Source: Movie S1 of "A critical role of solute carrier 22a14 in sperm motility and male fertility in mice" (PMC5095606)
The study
The authors made mice lacking the Slc22a14 gene with CRISPR/Cas9. Slc22a14 is a predicted membrane transporter of the organic anion/cation family, made in male germ cells. They compare the sperm and male fertility of these mice with those of wild-type mice.

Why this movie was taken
It is the wild-type recording, the control for a matching movie of Slc22a14-/- sperm. Sperm from the epididymis of mature mice were kept in TYH medium at 37 °C for 0.5 h, then placed in a pre-warmed chamber 10 µm high and filmed with a digital camera on an Olympus IX-70 microscope. It is a single panel of transmitted light (it looks like phase contrast; the paper does not say), with no fluorescent marker, so colour carries no information. From such videos the authors sorted sperm by eye into three groups: highly motile with progressive motility, motile with weak or no progression, and immotile. No clock or scale bar is printed; frame interval, real duration and pixel size are not given.

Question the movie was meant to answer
How do wild-type sperm move under these conditions, and how many fall into each motility group?

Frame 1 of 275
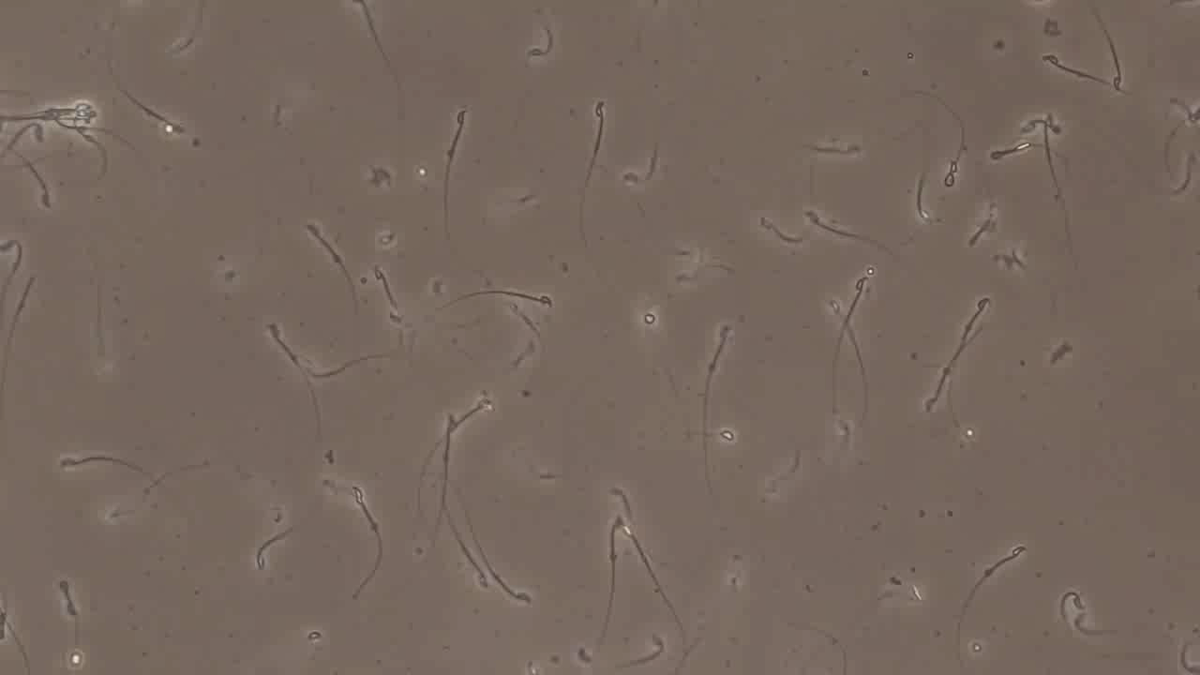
These are mature mouse sperm from the epididymis, each a hooked head carrying the DNA and acrosome, a thicker midpiece wrapped in mitochondria, and a long, tapering principal piece. Dynein motors along the axoneme burn ATP from mitochondria and glycolysis to slide microtubule doublets, and alternating sliding on opposite sides bends the tail into waves that push the cell forward. In other work, bicarbonate in media such as TYH raises cAMP through soluble adenylyl cyclase and speeds the beat within minutes, while albumin and calcium support slower capacitation; at 0.5 h these cells are probably activated but only early in that process.

The wild-type cells set the baseline for how many sperm swim progressively, move weakly or stay still, against which loss of the Slc22a14 transporter can be judged.

Here many sperm lie separately, with shallowly curved tails and normal-looking hooked heads. Some carry a small swelling partway along the tail, probably a cytoplasmic droplet left from maturation at the end of the midpiece. Others overlap or gather head to head, which could hamper swimming. Faint or incomplete tails may be beating quickly or lying out of focus, so one still frame cannot assign any cell to a motility group.

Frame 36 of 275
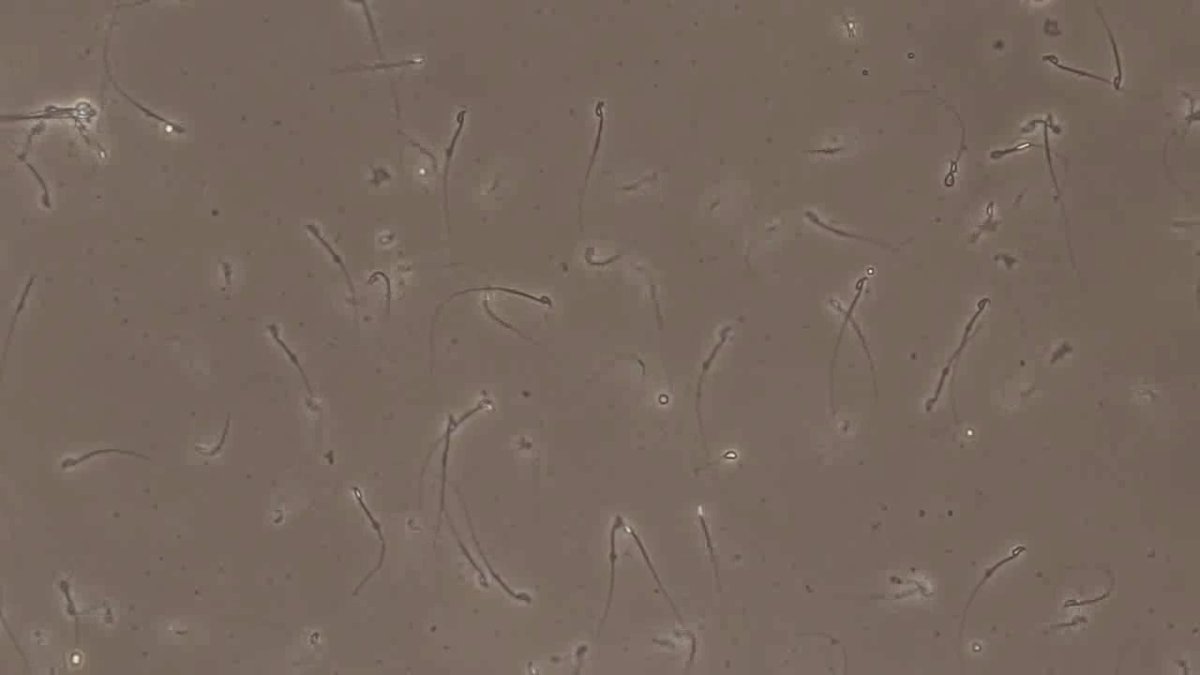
The wild-type sperm separate into distinct behaviours. Some travel: one that enters beside a long adherent tail at the edge follows that tail and covers most of a sperm length in about 17 frames. Their changing tail curves fit dynein-driven bending that produces thrust. The faint, blurred cells are mostly motile, which supports the first note's suspicion that they were beating.

A second group flexes without travelling. The hooked cell beside the head-to-head pair keeps its head at one spot while its tail swings and fades, and a few others elsewhere do the same, so their heads are probably held by the glass. The curled sperm near the corner of the field also reshapes its tail strongly in place, with a second sperm's head close against it. Their motors work, but the thrust is wasted.

Most of the sharply outlined sperm, including the joined and crossed ones, keep their place, with slight tail-tip shifts in a few. They may be dead, quiescent or stuck to the glass. A small round particle drifts while they stay still, probably nudged by passing swimmers, which suggests adhesion.

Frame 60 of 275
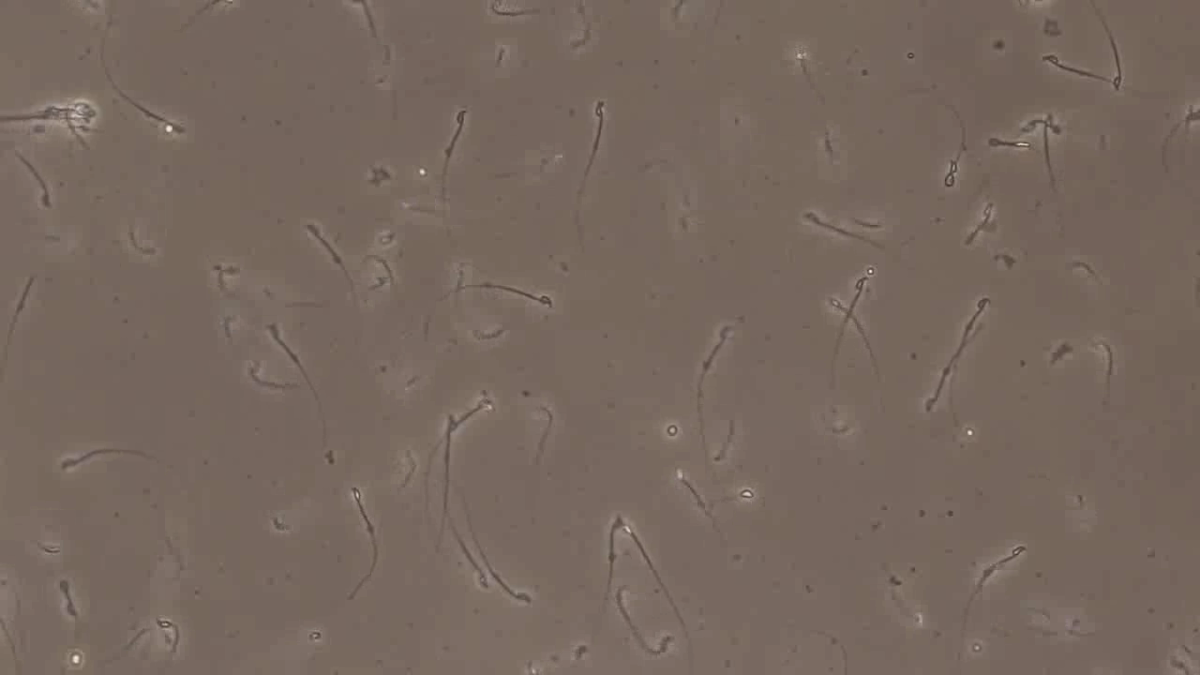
The active sperm keep swimming without obvious loss of drive: the open medium is restocked with differently placed, differently bent cells throughout, so dynein is still turning ATP into travel. The cell now lying between the diverging tails of the head-to-head pair shows a deep tail bend, but its head has not left its spot, so this is a tethered sperm caught at full bend and not evidence of hyperactivation.

One sperm seems to linger beside a stationary cell's tail, perhaps slowed by contact.

The curled sperm flagged earlier is still in its place. It and the partner beside it uncoil, overlap and coil again within the same small area for nearly the whole interval. Such vigorous bending without travel fits a hold on the glass or between the two cells.

The immobile group keeps its positions, including the crossed and joined cells. The round particle drifts on steadily past them, which suggests slow fluid flow as well as nudging and supports adhesion to the glass. Adhesion alone does not show whether those cells are dead.

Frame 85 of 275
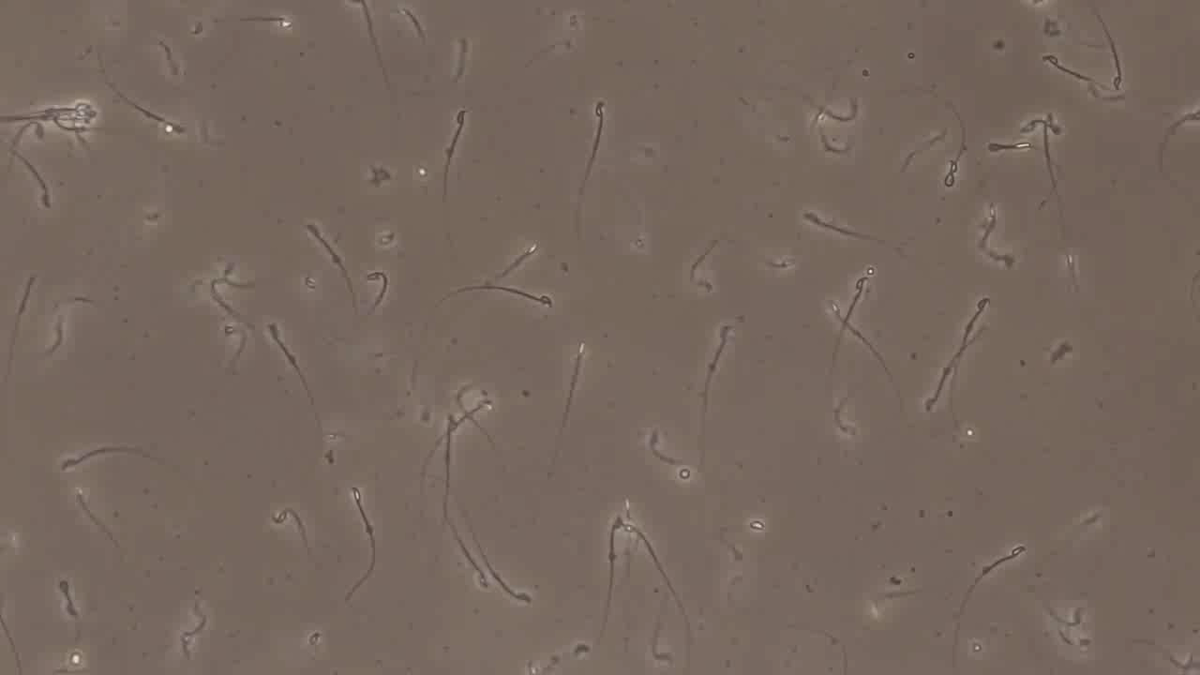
Several wild-type sperm now look motile but poorly progressive: their dynein bends the tail, yet little of that work becomes travel. In the open medium beside the branched group of stationary cells, what is probably one sperm shifts only a short way while going from curved to needle-straight with a bright head. A flat head turning edge-on would look like this, so it is probably rolling and its beat may be seen side-on; a straight tail here need not mean a stopped motor. Swimmers also keep occupying the small tangle left of that group, where contact may be holding them back. Elsewhere, motile cells keep turning over, so the progressive population persists.

Beside a small patch of debris, another bright-headed sperm swings its head round the patch through more than a third of a turn while its tail points inward. A tail held near the debris would turn thrust into rotation in just this way.

The round particle and a nearby oval one are both carried the same way. The round one's pace barely changes when a bent sperm overlaps it, so slow flow is enough to explain this stretch. The immobile cells hold their places, with only slight tail sway that flow or passing swimmers could cause.

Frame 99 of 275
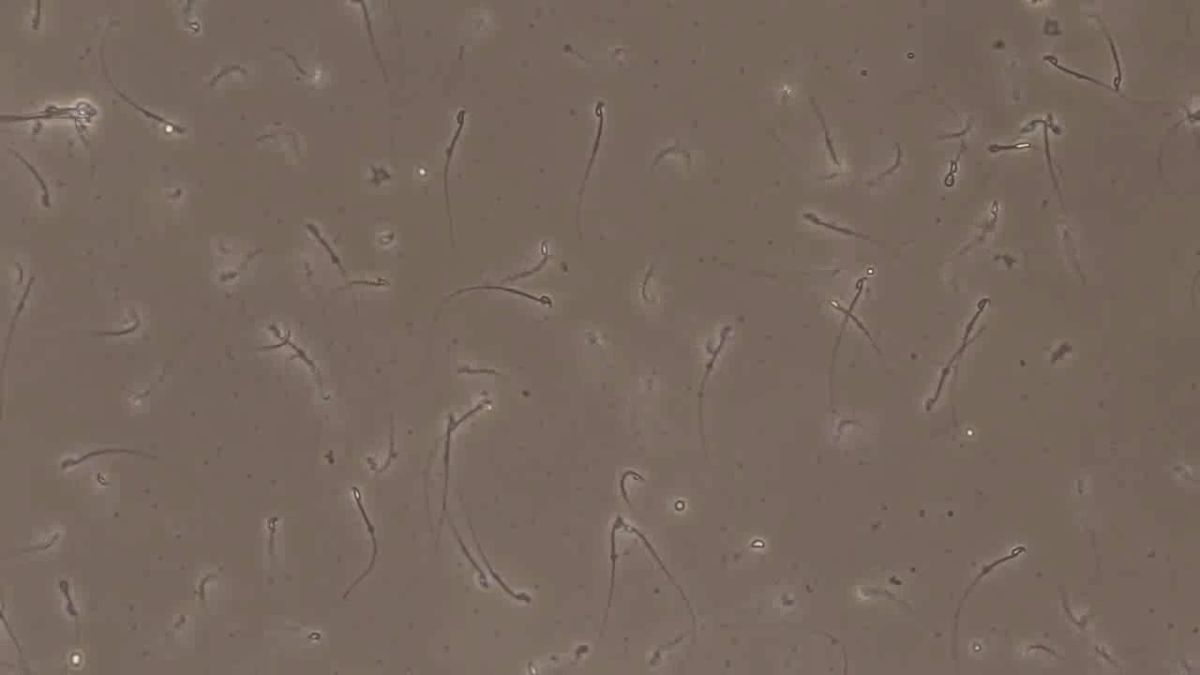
The wild-type sample clearly includes sperm whose dynein-driven tails beat without carrying the cell forward. One sperm near the isolated stationary cells keeps its head at almost the same spot while its tail changes from hooked to blurred to straight and its head alternates between an open loop and a compact profile. Its axoneme is working and it is probably rolling; loose attachment to the glass by the head would explain the lack of travel, though a weak or symmetric beat could do the same.

The needle-straight sperm noted earlier stays near its place throughout, going from straight to hooked to blurred and back, which supports poor progression rather than a stopped motor. Another bright-headed cell keeps its head still beside the curved adherent sperm, its tail reaching that cell's tail, and flexes there throughout.

Elsewhere, swimmers turn over, and one that lingered at the branched group is no longer there, so contact there probably delays cells rather than trapping them. One stationary cell looks newly branched, most likely because a swimmer overlaps it. In the head-to-head pair, one tail stays bowed outward although the heads remain joined; visitors touch those heads, so contact or a weak beat of its own could be responsible. The round and oval particles drift on past other adherent sperm.

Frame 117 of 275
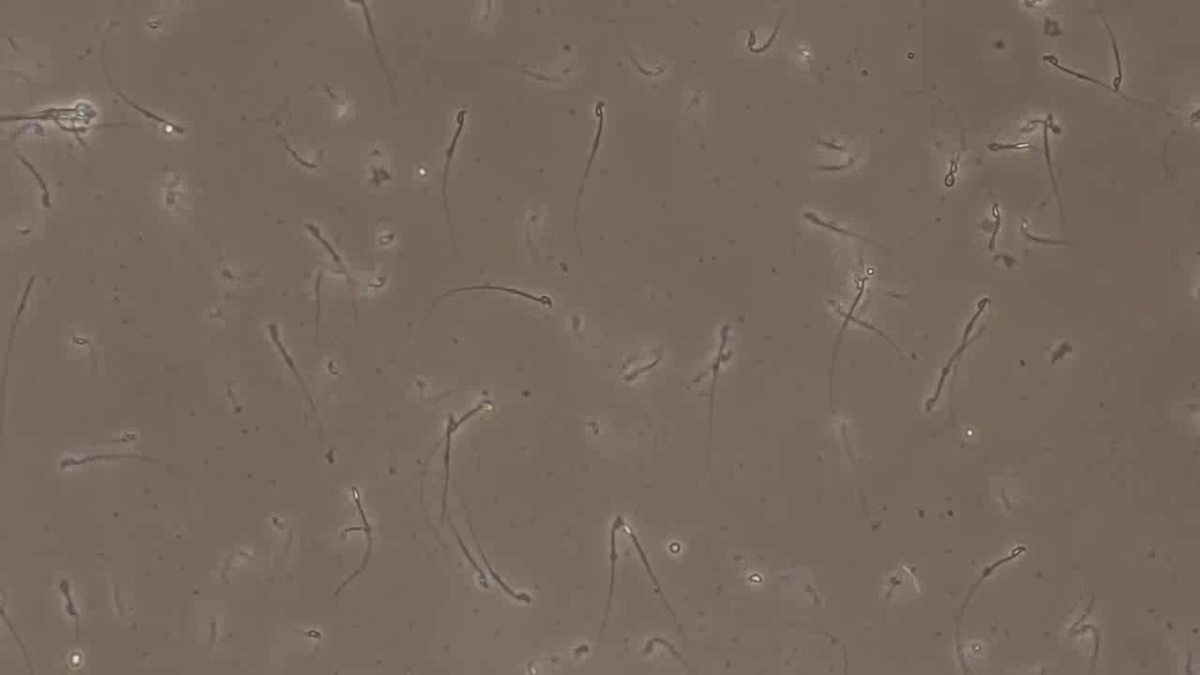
The wild-type swimmers are now mostly passing over or briefly touching the adherent sperm. The stationary cell that looked newly branched loses its extra arm, gains another at its head, then is single again, confirming that swimmers caused the branching. A bright-headed companion beside the curved stationary sperm also leaves. Their axonemes evidently supply enough thrust to break most contacts.

Contact may sometimes last longer. At the large clump of heads, an extra loop and fine tail appear early and remain, probably a swimmer lodged there, though an existing member's tail swinging into view could look the same. Just beside the clump, a head-fixed sperm's tail goes from hooked to straight and back about every six frames. That is probably one beat cycle, unless faster beating is being undersampled.

The sperm beating beside the short stationary cell still keeps its head nearly fixed while its tail changes direction. Another near the crowded group keeps a looped head in place as the tail around it appears rearranged. Both fit head-tethered cells with working dynein, so lack of travel does not by itself mean a weak motor. In the crossed pair, too, one head stays put while its tail spreads further from its partner's and changes curve, so a cell that keeps its place is not always still.

The other stationary cells hold their places while the round and oval particles drift by similar distances, as expected from slow flow.

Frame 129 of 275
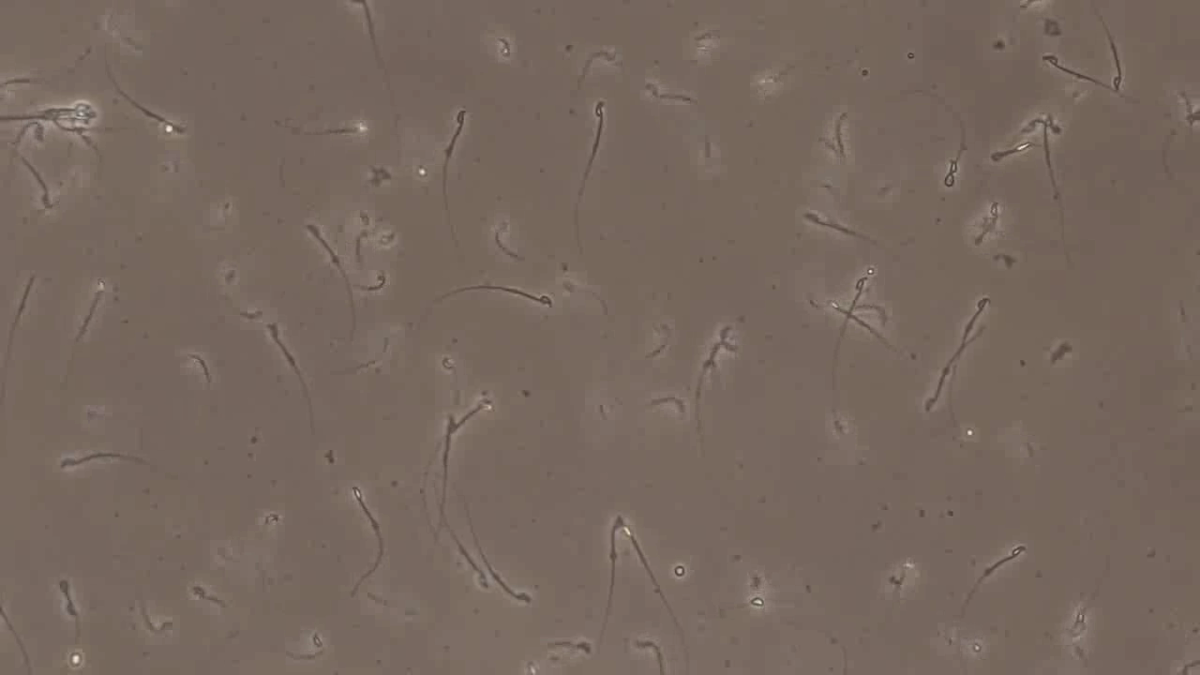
Several of these wild-type sperm are spending dynein's work on beating in place. The clearest keeps its hooked head beside an adherent sperm's midpiece while its tail swings from a wide arc to nearly straight and back to a curve. A head fixed to glass would make such a pivot, although contact with its neighbour could also hold it. Nearby, what is probably a single bright-headed sperm hovers within a small area, alternating between curved, blurred and needle-straight. That fits rolling with little progress, as proposed for the earlier straight cell.

Another straight-tailed cell near the edge seems to creep headfirst, suggesting weak but directed thrust, whereas the fast swimmers are replaced between views. Progression therefore looks graded, which makes sorting by eye less clear-cut at the boundary.

Swimmers still come and go at the adherent cells: one loses its cross-arm, while the crossed pair gains a loop. The round and oval particles drift together past those fixed cells, so slow flow continues.

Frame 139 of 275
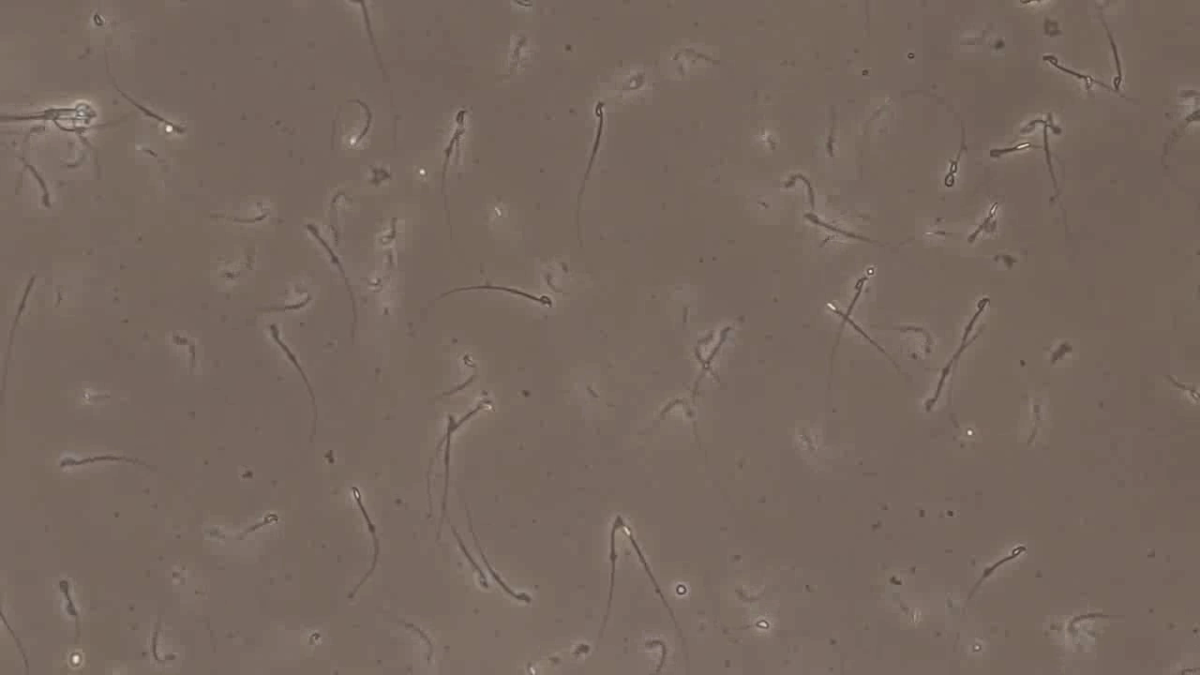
Active wild-type sperm are still reaching the adherent cells, but the length of contact varies. Beside the crossed pair, the extra loop opens, then swings out as an arm; what is probably the same sperm then lies bent just clear of them, leaving the pair clean. Its dynein-driven bends were enough to free it, though it has gone only a short way.

Another sperm lingers at the head of the oblique adherent cell, pointing outward and reshaping from curved to straight to hooked. Its motors work, so brief attachment there or to the glass is a likelier reason for staying than a stopped beat. The upright adherent cell near the centre gains a parallel companion, then a blurred loop at its head, then a cross-over at its midpiece, from one restless swimmer or several in turn.

The straight, bright-headed hoverer probably reappears strongly curved nearby, as rolling would predict. The headfirst creeper hooks sharply and fades, and a straight, bright-headed sperm then lies close by pointing another way, probably the same cell after a turn. The sperm circling the debris has carried its head almost back to the side where its turn began, so its beat has been steady enough for nearly a full rotation. The immobile cells hold their places while the particles drift on.

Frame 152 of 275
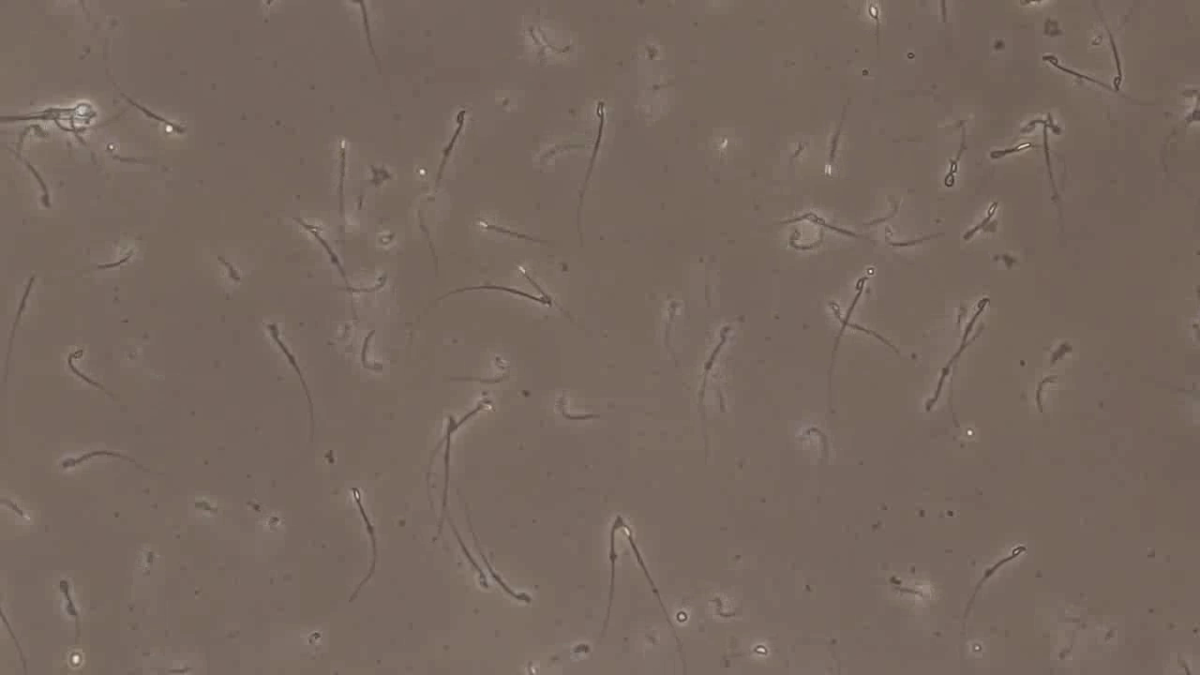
The dynein of some sperm is working hard for very little travel. The clearest case lies in the medium above the curved adherent sperm. There a bright head creeps only a short way while the cell goes from a compact blur to a drawn-out tail, blurs again, and ends needle-straight. The flat head and beat plane are probably turning between face-on and edge-on views. Such rolling would be hard for a head firmly glued to glass, so this cell is more likely loosely held or producing little net thrust. A second straight, bright-headed sperm also stays close to one spot for about half the interval.

At the curved adherent sperm's head, a motile cell lies across as a straight, bright-headed arm, so that contact lasts at least briefly. By contrast, a swimmer crossing the head of an upright adherent sperm is quickly gone, as expected of a cell with effective thrust.

The adherent sperm otherwise hold their places while the round and oval particles drift on together.

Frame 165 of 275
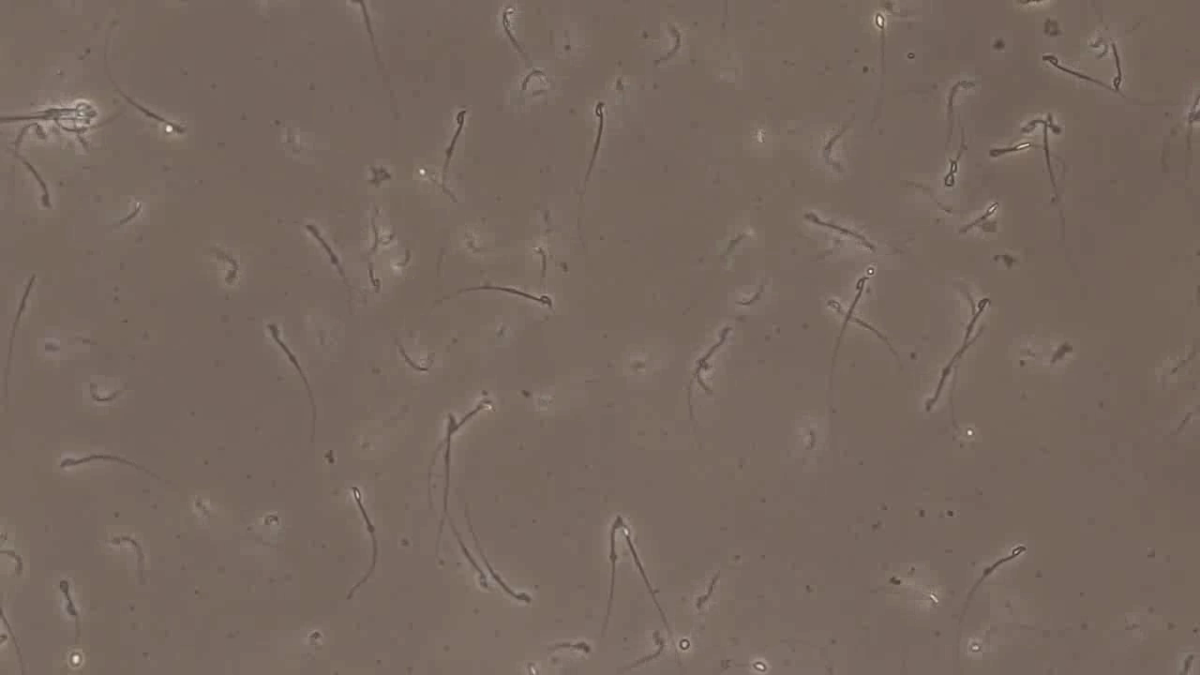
Some active wild-type sperm are holding almost the same ground throughout. The bright-headed cell above the curved adherent sperm creeps only slightly headfirst while its outline passes from straight to blurred to hooked and back. This supports rolling with little net thrust, or a loose hold. Its dynein keeps working, so this looks like sustained poor progression.

At the curved sperm's own head, the straight arm comes away, and a motile cell hovers just above, touching back at least once. If it is one sperm, it detaches easily but gains little distance. The upright adherent cell near the centre is briefly bare, then gains a midpiece branch, again from a passing or returning swimmer.

One straight, bright-headed sperm at the edge slips slightly tail-first, the way the particles drift. Sperm normally swim headfirst, so it is probably an unattached cell carried by flow: stillness need not mean adhesion, nor displacement propulsion. Fast swimmers keep turning over elsewhere.

